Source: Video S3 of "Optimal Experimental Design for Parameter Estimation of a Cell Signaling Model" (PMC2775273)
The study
The authors switch PI3K signalling on and off with drugs in single living, serum-starved NIH 3T3 mouse fibroblasts, and use the fluorescence time courses to fit a mathematical model of the pathway.

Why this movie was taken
It is the second experiment whose drug doses and timing were chosen by computer. The cell was transfected with CF-p85 (CFP-FKBP-p85 peptide, cyan/blue), Y-PH (YFP-tagged PH domain of Akt, yellow/orange, a sensor that binds the lipid PIP3) and untagged Lyn-FRB, anchored at the plasma membrane. The drug iRap links FKBP to FRB; the p85 peptide can activate PI3K, which makes PIP3; LY29 (LY294002) inhibits PI3K. iRap (label: 0.5 µM) is present from the start; at 10 min iRap is doubled and 10 nM LY29 added; at 20 min LY29 is raised (final label: 1 µM iRap, 25 µM LY29). Single spinning-disk confocal view, one frame per minute, clock 00:00 to 24:00 (min). The green square marks the cytosolic region measured. No scale bar.

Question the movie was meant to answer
Where in the cell are CF-p85 and Y-PH, and does the distribution of either change, and when, as the drugs are added?

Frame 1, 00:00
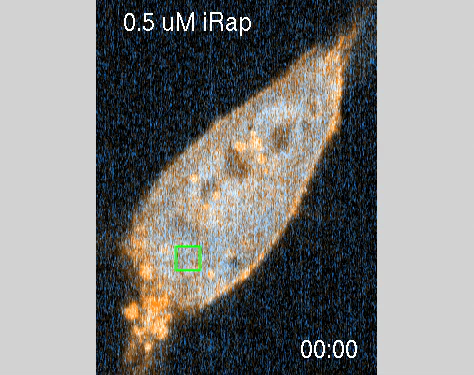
This fibroblast carries a drug-operated switch for PI3K. Lyn-FRB, untagged and so invisible here, is anchored in the plasma membrane, while CF-p85 begins as a soluble protein. iRap bridges FKBP to FRB and should pull CF-p85 to the membrane. There the p85 peptide can bring endogenous PI3K next to its lipid substrate, PIP2, to make PIP3 (shown with this system in neutrophils, PMC2518103). Y-PH then leaves the cytosol to bind PIP3, so its rim-to-cytosol balance reports the lipid. Phosphatases such as PTEN remove PIP3, so blocking synthesis with LY29 should release the sensor. The experiment tests how quickly each step follows the drugs.

At this first time point CF-p85 is still spread through the cell interior, with no enrichment at the edge, so iRap has not yet visibly acted. Y-PH is also in the interior, but already outlines the spindle-shaped cell, about 1.2 times brighter at the rim than in the cytosol, and is strong in a cluster of rounded protrusions at one pole and in a few internal spots. Some PIP3 is therefore probably present despite starvation, more likely from basal PI3K activity than from iRap; another cell of the study shows the same outline before any drug. The cluster may partly reflect folded membrane, and the internal spots could be endosomes or sensor aggregates. Small dark areas exclude both proteins, probably vacuoles or nucleoli.

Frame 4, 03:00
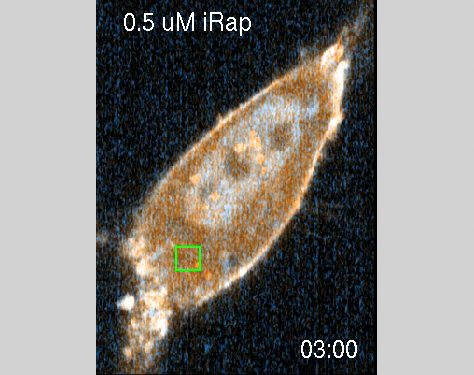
IRap has loaded CF-p85 onto membrane-anchored Lyn-FRB, and most of that shift took under a minute: by 01:00 CF-p85 has already left about two thirds of the measured cytosolic square and joined Y-PH at the rim, which sharpens further by 02:00 and then changes little. Such speed fits diffusion of a soluble protein followed by capture. The polar protrusions gain CF-p85 too, so they are probably membrane carrying Lyn-FRB.

A central oval keeps most of its CF-p85. This is probably the nucleus, where exit through the pores is slower than cytosolic capture, so the dark areas inside it are more likely nucleoli than vacuoles. The Y-PH spots over it gain little CF-p85, suggesting they lack accessible Lyn-FRB.

PIP3 begins to follow more slowly. Cytosolic Y-PH is unchanged through 02:00 and only a few percent lower at 03:00, while its rim-to-cytosol ratio climbs from about 1.2 to 1.5. Enzyme must make lipid after it is recruited, so a gradual response is expected; neutrophils driven by a similar switch make PIP3 within about 30 seconds of recruitment (PMC2518103). From 02:00 the narrow pole opposite the protrusions has a thicker, more irregular edge, possibly early PIP3-driven, Rac-dependent ruffling.

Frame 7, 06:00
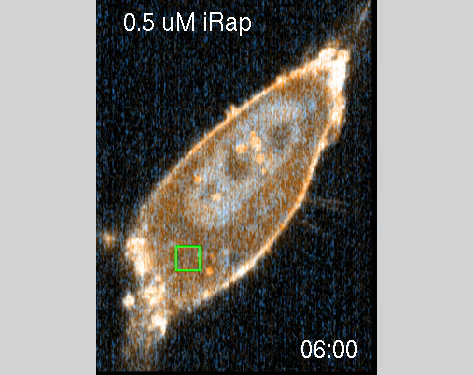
PIP3 keeps building up at the plasma membrane, minutes after p85 arrived there. Between 03:00 and 06:00 the rim becomes more continuous and gains Y-PH relative to CF-p85, and its Y-PH rim-to-cytosol ratio rises from about 1.5 to 1.7, while Y-PH thins by roughly 15% in the cytosol, including the measured square. The two steps are now clearly separate in time: p85 is captured within about a minute, but PI3K must then make PIP3 faster than phosphatases remove it. Much Y-PH stays cytosolic, so the sensor does not appear saturated. Bleaching is an unlikely cause, because another cell of the study kept its cytosolic Y-PH steady through five drug-free minutes.

The narrow pole thickens into a bright, folded edge by 05:00–06:00, and small projections grow along both flanks. This fits ruffling through PIP3-activated Rac exchange factors, although stacked membrane there would brighten both probes without more PIP3 per area. At the opposite pole the rounded protrusions thin out, perhaps by retracting or leaving the focal plane.

CF-p85 persists in the nucleus, with little change, consistent with slow exit. The Y-PH spots stay in place, so they are evidently not a readily released sensor pool.

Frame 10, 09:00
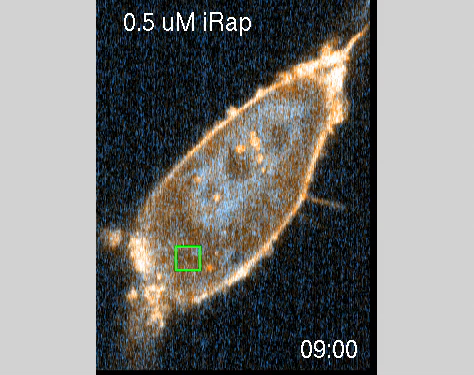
PI3K probably continues to outpace the PIP3 phosphatases under unchanged iRap. Y-PH thins by another 15% or so in the cytosol, including the measured square, while staying strong along the plasma membrane, where it is now about twice as bright as in the cytosol. The change is gradual, with no sudden step like the capture of CF-p85, and it runs at about 5% per minute, as fast as in the previous interval. PIP3 has therefore not yet visibly reached a balance between synthesis and removal.

The narrow pole remodels most. By 08:00 its folded edge spreads back along one flank as a thicker, ragged band, which persists at 09:00. This supports ruffling, probably through Rac-driven actin assembly. A thin process beyond this pole, only a faint streak before, becomes distinct at 09:00, and a side fibre sharpens from 07:00. Both could be filopodia or retraction fibres gaining sensor, or simply entering the focal plane.

The nucleus keeps most of its CF-p85 but becomes about a fifth poorer in Y-PH, probably because Y-PH exits through the pores as its cytosolic pool falls.

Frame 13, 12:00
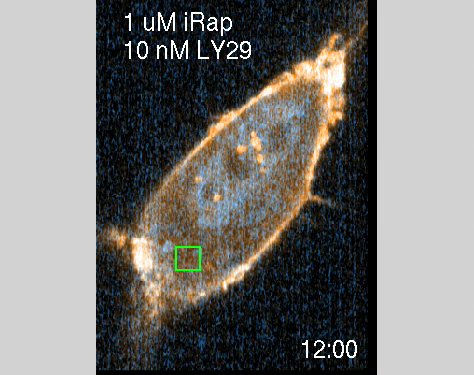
PIP3 signalling approaches its plateau across the first drug change at 10:00. Cytosolic Y-PH, including in the measured square, goes on falling to about 11:00, then its loss slows to roughly 2% per minute, while the plasma membrane stays bright. The slowing probably marks synthesis and removal coming into balance: another cell of the study, given iRap without LY29, levelled off about eight minutes after iRap. Little inhibition is expected, since LY29 half-inhibits PI3K at around a micromolar and 10 nM should barely slow PIP3 synthesis, but the slowing coincides with the additions, so a small drug effect cannot be excluded. Doubling iRap draws no further CF-p85 to the rim, probably because the first dose had already captured most of the accessible protein.

Downstream, the membrane keeps remodelling. A small bump on one flank broadens from 10:00 into a low, ragged band that persists, and the narrow pole's folds grow bulkier, enclosing a small dark gap by 12:00. This fits continued Rac-driven ruffling; the gap may be medium trapped between folds or a nascent macropinosome. The side fibre shortens and the process beyond the pole fades, through retraction or loss of focus. The nucleus still keeps much of its CF-p85.

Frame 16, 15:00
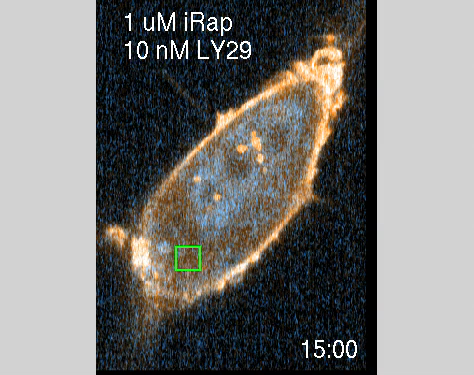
PIP3 stays near its plateau five minutes into the combined 1 µM iRap and 10 nM LY29 dose. Y-PH holds its membrane outline, and its cytosolic pool creeps down by only 1–2% per minute, far slower than before 09:00; the nuclear pool drifts down a little faster, following the cytosol. CF-p85 remains at the rim and in the nucleus. A low dose that still permits slow sensor loss from the cytosol is evidently not letting PIP3 collapse, which strengthens the view that 10 nM barely restrains PI3K. A flat sensor signal need not mean an idle pathway: synthesis and phosphatase removal probably continue at nearly matched rates, which only a stronger block could expose.

The membrane keeps reshaping under this steady signal. At the narrow pole, the folds rearrange by 14:00 into an arch around a dark space, clearer at 15:00. This fits a ruffle curling over trapped medium; nothing shows it sealing or moving inward, so a macropinosome remains unproven. The flank band gathers into a compact peak by 14:00, with a faint thread beyond it at 15:00, perhaps a filopodium or retraction fibre. The side fibre shrinks to a stub after 13:00, by retraction or loss of focus.

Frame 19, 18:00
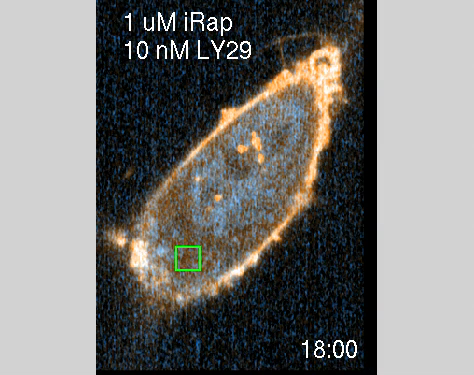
PI3K signalling still sits near its plateau after eight minutes of 1 µM iRap and 10 nM LY29. Y-PH holds the membrane outline, its cytosolic pool, including the measured square, drifts down by only about 1–2% per minute, and CF-p85 stays at the rim and in the nucleus. This is a useful baseline: because the drift is still downward, any rise in cytosolic Y-PH after the next LY29 step would be a reversal and could be attributed to the inhibitor.

The membrane keeps turning over under this constant signal. Folds beside the narrow pole thicken and merge into a broader ruffle by 17:00–18:00, while a rounded lobe on the opposite flank flattens. The arch at the tip persists and its dark space rounds up, but it does not move inward, so uptake remains unproven.

Faint threads outside the cell change direction between minutes, and one from the narrow pole bends by 18:00. If these are the same threads, they are probably loose filopodia or detached fibres rather than taut, anchored retraction fibres.

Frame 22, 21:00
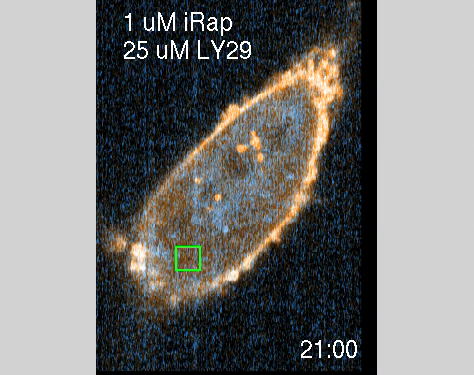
PI3K is probably now blocked, and PIP3 begins to fall as phosphatases remove lipid that is no longer replaced. LY29 reaches 25 µM at 20:00, well above its roughly micromolar half-inhibitory dose. Cytosolic Y-PH, which has drifted down until 20:00, turns upward by 21:00, rising about 7% in the measured square and slightly in the nuclear region, while the rim loses a little Y-PH. The shift is modest, so this is an early sign of sensor release, but the change of direction is what an effective block should produce. Much Y-PH remains at the rim, as expected if existing PIP3 takes minutes to clear.

CF-p85 stays at the membrane: LY29 blocks PI3K's catalytic site, not the iRap bridge, so recruitment and lipid output can separate. Another cell of the study shows this plainly: with 8.7 µM LY29 present, CF-p85 was captured while Y-PH stayed cytosolic.

The narrow pole's arch is already closing at 19:00, when its dark space has shrunk, then breaks up at 20:00 into thinner, looser folds by 21:00. Because this began before the dose, ordinary ruffle turnover or a focus shift is the likelier start, with reduced Rac drive at most adding to it. The Y-PH spots persist.

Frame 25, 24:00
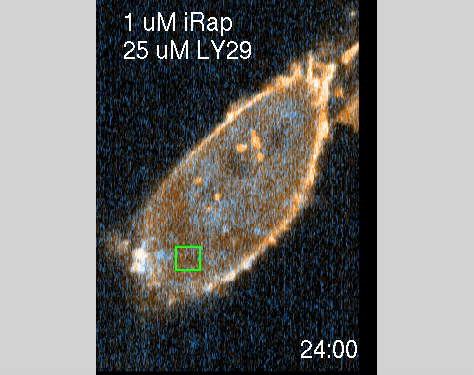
PIP3 probably keeps falling under 25 µM LY29, as phosphatases clear lipid that PI3K no longer replaces. From 21:00 to 24:00 the plasma membrane gradually loses Y-PH, while the cytosol and nuclear region become richer in it, so the rim-to-cytosol ratio drops to about 2.0 from 2.4 just before the dose. This continuing trend strengthens the early sign of sensor release, and bleaching alone would not enrich the interior. Release remains partial: four minutes after the dose the cytosol has regained only about a fifth of the Y-PH it lost, and Y-PH still outlines the cell, so some PIP3 probably persists. CF-p85 stays at the rim, showing that recruitment outlasts lipid output, while its nuclear pool fades, probably through continued slow exit.

The ruffles subside too. The narrow pole's folds thin into a few spikes by 23:00–24:00, the flank peak flattens, and the rim dims. This sustained loss makes reduced Rac-driven actin assembly more plausible than at 21:00, though cause is not proven.

Beside this pole, a Y-PH-bearing wedge and band appear only at 24:00. They are probably a neighbouring cell's protrusions, or processes entering focus. The internal Y-PH spots remain, unaffected by PI3K block.

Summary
This fibroblast's PI3K switch has two separable steps: iRap captures CF-p85 on membrane-anchored Lyn-FRB, then recruited p85 can bring PI3K to its lipid substrate. PIP3 draws Y-PH to the membrane, and phosphatases reverse this when synthesis stops.

At 00:00 CF-p85 was interior, while Y-PH already outlined the cell. By 01:00 about two thirds of the CF-p85 in the measured square had gone and the rim had gained it, although a probable nuclear pool remained. Y-PH followed more slowly: its rim rose from the first minutes, its cytosolic signal fell from 03:00 to about 11:00, by more than a third, and the narrow pole ruffled. The fall then slowed to about 1–2% per minute through 20:00, with no clear response to doubled iRap plus 10 nM LY29. After LY29 rose to 25 µM at 20:00, cytosolic Y-PH turned upward by 21:00, the rim declined and the ruffles thinned. CF-p85 stayed at the membrane, so recruitment outlasted lipid output. Falling PIP3 is the likely explanation, but only about a fifth of the lost cytosolic Y-PH had returned by 24:00.

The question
The movie answers this largely. CF-p85 clearly moves from cytosol to plasma membrane between 00:00 and 01:00, sharpens there by 02:00 and remains through 24:00; its nuclear pool persists but fades. Y-PH is present at the rim, in the cytosol and in internal spots from the start. It shifts toward the membrane, best seen by comparing 00:00, 03:00, 06:00, 09:00 and 12:00: its rim-to-cytosol ratio doubles from about 1.2 to 2.4 by 19:00. The 10:00 addition causes no clear redistribution, though the fall slows around then. Partial Y-PH return appears at 21:00 and continues to 24:00. Display saturation of the brightest rim, ruffling and focus changes make the Y-PH amounts uncertain. This movie has no untreated period, but the study's Video S1 cell kept Y-PH and CF-p85 steady through five drug-free minutes, so bleaching is unlikely to explain the early shifts, and it released Y-PH in the same direction after 25 µM LY29.

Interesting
The ruffling is polarized: CF-p85 lines most of the rim, yet the largest folds form at the narrow pole. PIP3 may act through a pre-existing Rac or actin bias there; in neutrophils, uniform PI3K activation alone can polarize the cell (PMC2518103). The pattern is clear, the mechanism speculative. A Rac biosensor, Rac inhibition and a membrane-volume marker would test it.

CF-p85 stays in the probable nucleus long after its cytosolic capture, but not unchanged: it falls by roughly 40% between 01:00 and 24:00 while rim CF-p85 holds much steadier. In Video S1 the nuclear signal was flat before iRap and declined slowly after it. Slow pore exit followed by capture fits best, though nuclear binding or focus change could contribute. A DNA dye, nuclear FRAP and FKBP lacking p85 would separate these.

Two internal populations differ. Y-PH spots with little CF-p85 persist despite PI3K block, suggesting aggregates or a PIP3-independent pool. Faint CF-p85-rich patches near the protrusion-bearing pole, visible at 12:00, 18:00 and 24:00, could be internalized Lyn-FRB membrane poor in PIP3; similar patches stand out after iRap in the study's other two cells. The spots are clear, the patches tentative. Endosome markers, tagged Lyn-FRB and a PH mutant unable to bind PIP3 would help.

